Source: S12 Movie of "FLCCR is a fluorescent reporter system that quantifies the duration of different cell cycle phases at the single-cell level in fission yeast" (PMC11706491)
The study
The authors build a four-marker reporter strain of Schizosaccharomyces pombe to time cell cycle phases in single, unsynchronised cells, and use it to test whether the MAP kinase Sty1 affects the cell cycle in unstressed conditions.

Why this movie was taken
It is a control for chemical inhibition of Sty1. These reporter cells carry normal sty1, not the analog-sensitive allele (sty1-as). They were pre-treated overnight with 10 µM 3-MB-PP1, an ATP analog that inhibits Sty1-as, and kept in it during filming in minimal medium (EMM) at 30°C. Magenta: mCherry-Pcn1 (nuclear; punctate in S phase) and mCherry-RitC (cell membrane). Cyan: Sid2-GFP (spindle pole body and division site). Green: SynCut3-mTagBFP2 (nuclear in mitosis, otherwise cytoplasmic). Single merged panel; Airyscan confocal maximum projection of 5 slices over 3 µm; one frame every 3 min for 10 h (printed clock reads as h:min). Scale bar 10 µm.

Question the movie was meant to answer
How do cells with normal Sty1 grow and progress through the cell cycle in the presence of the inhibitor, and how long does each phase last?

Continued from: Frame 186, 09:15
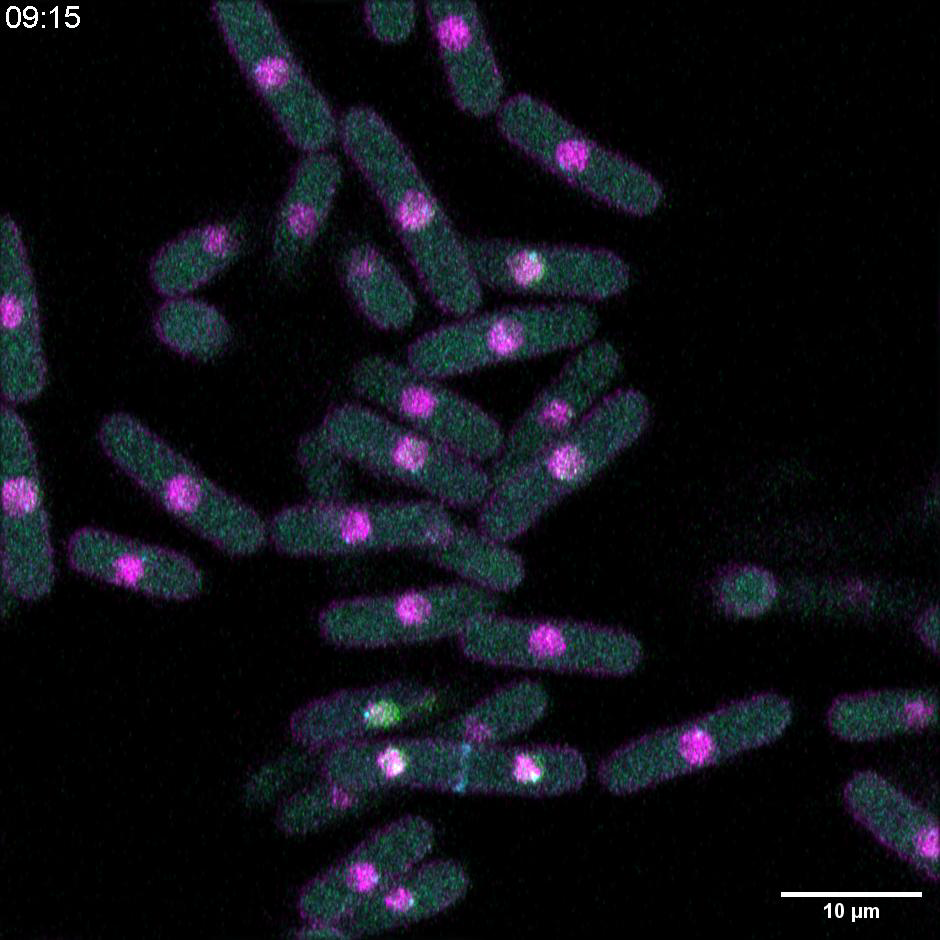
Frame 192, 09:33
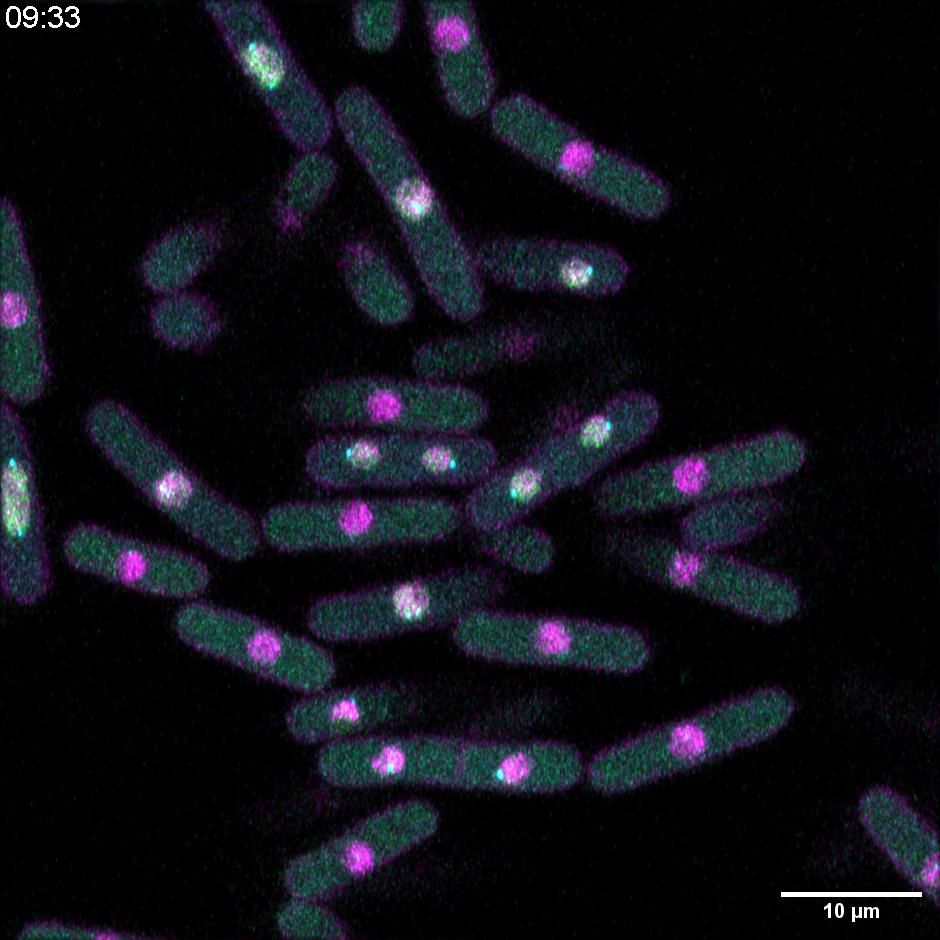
Five cells pass through early mitosis almost together, confirming that the modest nuclear SynCut3 in the central group at 09:15 was a lead-in to division. In the diagonal central cell and its left neighbour, SynCut3 builds up from 09:18 as the cytoplasm is depleted, presumably as Cdk1 becomes fully active. Sid2-marked poles flank the nuclei by 09:27, then the spindle stretches them at 09:30 and parts them by 09:33, so entry takes about 15 min but the split only about 3. The neighbour divides at only about 13–14 µm. The cell above them parts its nuclei by 09:30, while the left-edge and top-left cells are only stretching theirs. Three others now show raised nuclear SynCut3.

The lowest long cell loses division-site Sid2 by 09:27, after about 15 min, and RitC then marks its septal membrane. Its tilted neighbour's visible nucleus loses SynCut3 by 09:33, supporting the anaphase call. Pcn1 is uneven in the septated pair, but S phase remains uncertain. Commitment and exit continue without visible arrest.

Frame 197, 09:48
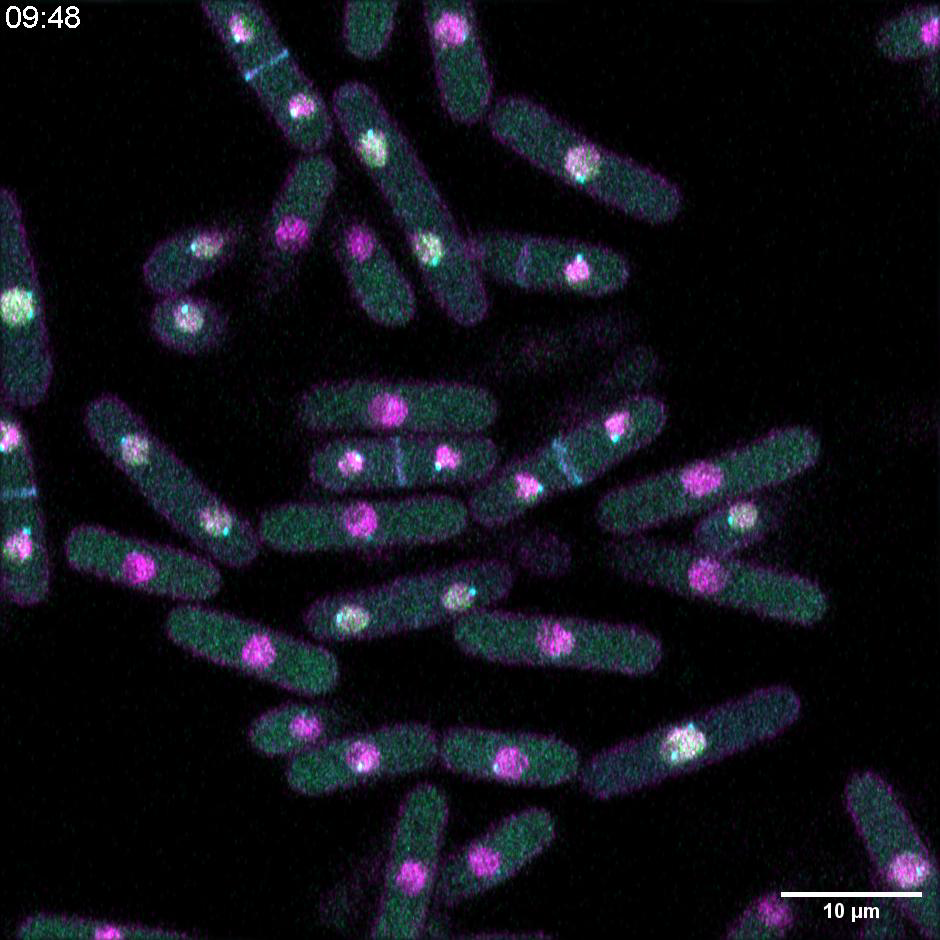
Mitosis passes through the colony in waves: the first group exits while a second completes anaphase and a third enters. In the diagonal central cell and its left neighbour, Sid2 marks the division site by 09:36–09:39, 3–6 min after the nuclei part, and still spans it at 09:48. By then SynCut3 has largely drained from their nuclei, presumably as Cdk1 activity falls. The top-left and left-edge cells follow a few minutes later.

The three cells with raised nuclear SynCut3 at 09:33 commit almost together. Their spindles stretch the nuclei by 09:42 and hold them about 8 µm apart by 09:48, with no Sid2 band across the middle yet. The long lower-right cell, about 16 µm, fills its nucleus with SynCut3 as its cytoplasm empties; the upper left-edge cell does likewise. SynCut3-rich nuclei also come into view in several tilted cells, probably carried there by anaphase.

The lowest septated daughters hinge apart around 09:39–09:42, about 30 min after Sid2 arrival. Division in 3-MB-PP1 thus keeps its earlier timing.

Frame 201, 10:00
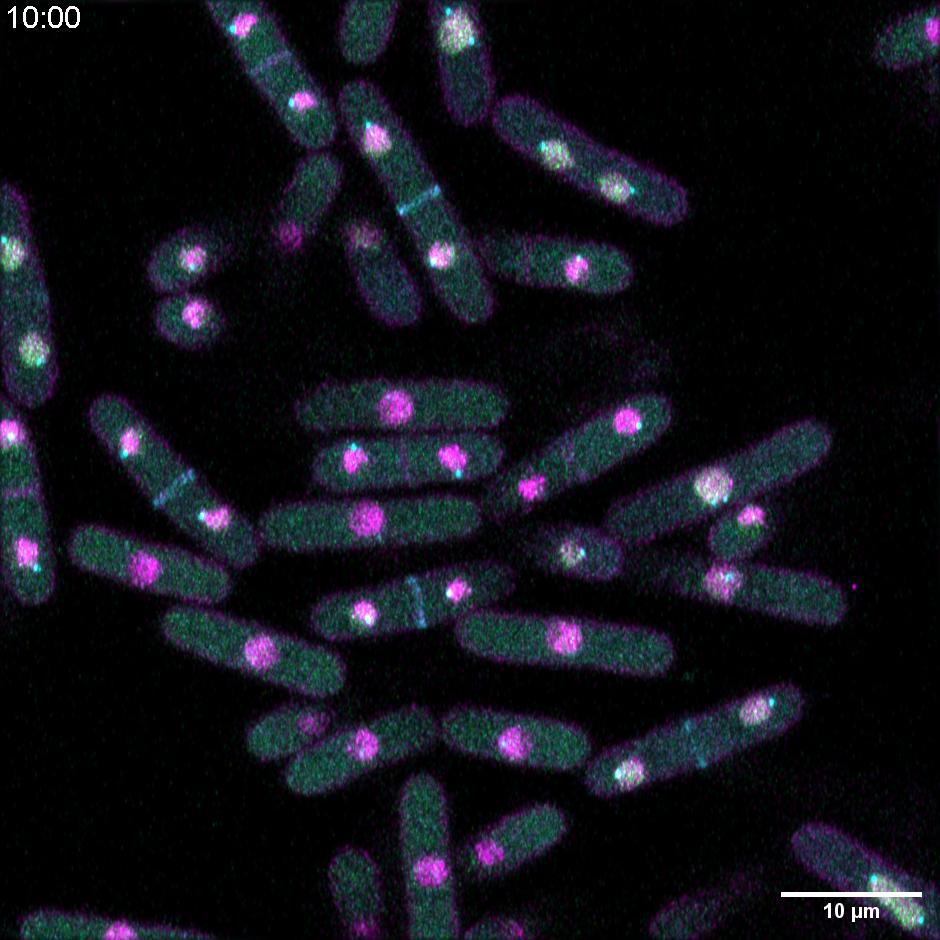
The colony is still committing to, completing and leaving mitosis as the film ends, with no visible arrest in 3-MB-PP1. The long lower-right cell shows late mitosis most clearly: its spindle stretches the SynCut3-filled nucleus at 09:51, parts it by 09:54 and carries the nuclei about 9 µm apart by 09:57, before Sid2 forms two cortical spots at the division site at 10:00. The upper left-edge and upper-right cells part their nuclei by 10:00; the bottom-right cell is still stretching its nucleus.

In the second wave, Sid2 arrives around 09:51 and still spans the three division sites at 10:00, while SynCut3 drains from the nuclei, presumably as Cdk1 activity falls. The first wave loses division-site Sid2 after about 12–18 min, leaving RitC-marked membrane. Two tilted neighbours lose nuclear SynCut3, supporting the earlier anaphase call.

Late stages thus kept similar timing for 10 h, arguing against a gross drug effect. Subtle delay needs untreated cells for comparison, and S phase is only estimated, from the packed-then-patchy Pcn1 that follows each well-focused division.

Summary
Fission yeast grow at their tips until Cdk1 triggers mitosis, then divide in the middle. Here cells with normal Sty1 repeat that cycle for 10 h in 3-MB-PP1, starting from four cells or pairs at different stages (00:00). SynCut3 fills the nucleus at mitotic entry, usually at about 15–18 µm cell length, and a spindle between two Sid2-marked poles then parts the nuclei within minutes (07:21–07:27, 09:30–09:33). Sid2 reaches the division site 3–6 min later and stays about 12–20 min. SynCut3 meanwhile leaves the nuclei, presumably as Cdk1 activity falls. RitC then marks the septal membrane, and daughters hinge apart about 25–35 min after Sid2 arrives, probably as the septum is digested. Over the same steps Pcn1 becomes bright and packed into part of each daughter nucleus, then patchy, then even, which probably reports S phase. Followed lineages return to mitosis repeatedly: the lowest one is in anaphase at 00:00, about 02:40 and 05:51. Sisters often stay within about 12 min of each other. By 10:00 cells are still entering, completing and leaving mitosis, and none is seen to arrest.

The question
The movie answers this largely, but not for subtle effects. Growth and division clearly continue in the inhibitor. Nuclear SynCut3 lasts roughly 30–45 min, and division-site Sid2 keeps its approximately 15 min stay from 05:15 to 10:00. Septation to the next mitotic entry took about 2 h in the lowest lineage (00:24 to about 02:30), and anaphase recurred after about 2 h to 3 h 20 min across lineages, with a median near 2 h 40 min in 14 tracked intervals. Pcn1 is unevenly packed from about 9 to 30 min after the nuclei part and patchy until about 45–50 min (18 nuclei). S phase therefore probably ends near daughter separation and most of the remaining interval is G2; when S phase starts is less clear, because exclusion from the nucleolus could also pack Pcn1. The companion movie of the same cells kept in DMSO gives a similar median interval (about 2 h 40 min, 23 intervals) and much the same Pcn1 sequence. With so few cells this argues against a gross drug effect but cannot exclude a subtle delay.

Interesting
1. Cells show a slow rise of nuclear SynCut3 before rapid commitment (05:15–05:42; 08:39–08:48). This could reflect partial Cdk1 activity before its feedback switches fully on. Fairly sure of the pattern, unsure of the cause. Test: quantify SynCut3 alongside a Cdk1 activity sensor, with Wee1 or Cdc25 altered.

2. Mitotic size and interval vary: some cells commit at about 13–14 µm (06:57, 09:18), others near 18 µm, and one re-entered only 1 h 30 min after its mother's septation. Size correction across generations is possible, but tilt can make cells look short. Moderately sure. Test: track birth size, added length and interval in flat microfluidic channels, with and without drug.

3. Pcn1 first packs into one side of the new nucleus, then forms bright patches, some at the nuclear edge, around separation (02:15–02:27, 05:33–05:48, 07:33–07:51). The packed stage may be early replication or G1 chromatin beside an excluded nucleolus; the patches look like late-replicating regions. Sure of the sequence, moderately sure of its meaning. Test: image a nucleolar marker with Pcn1, label DNA synthesis, or block replication with hydroxyurea and see whether the patches fail to appear.

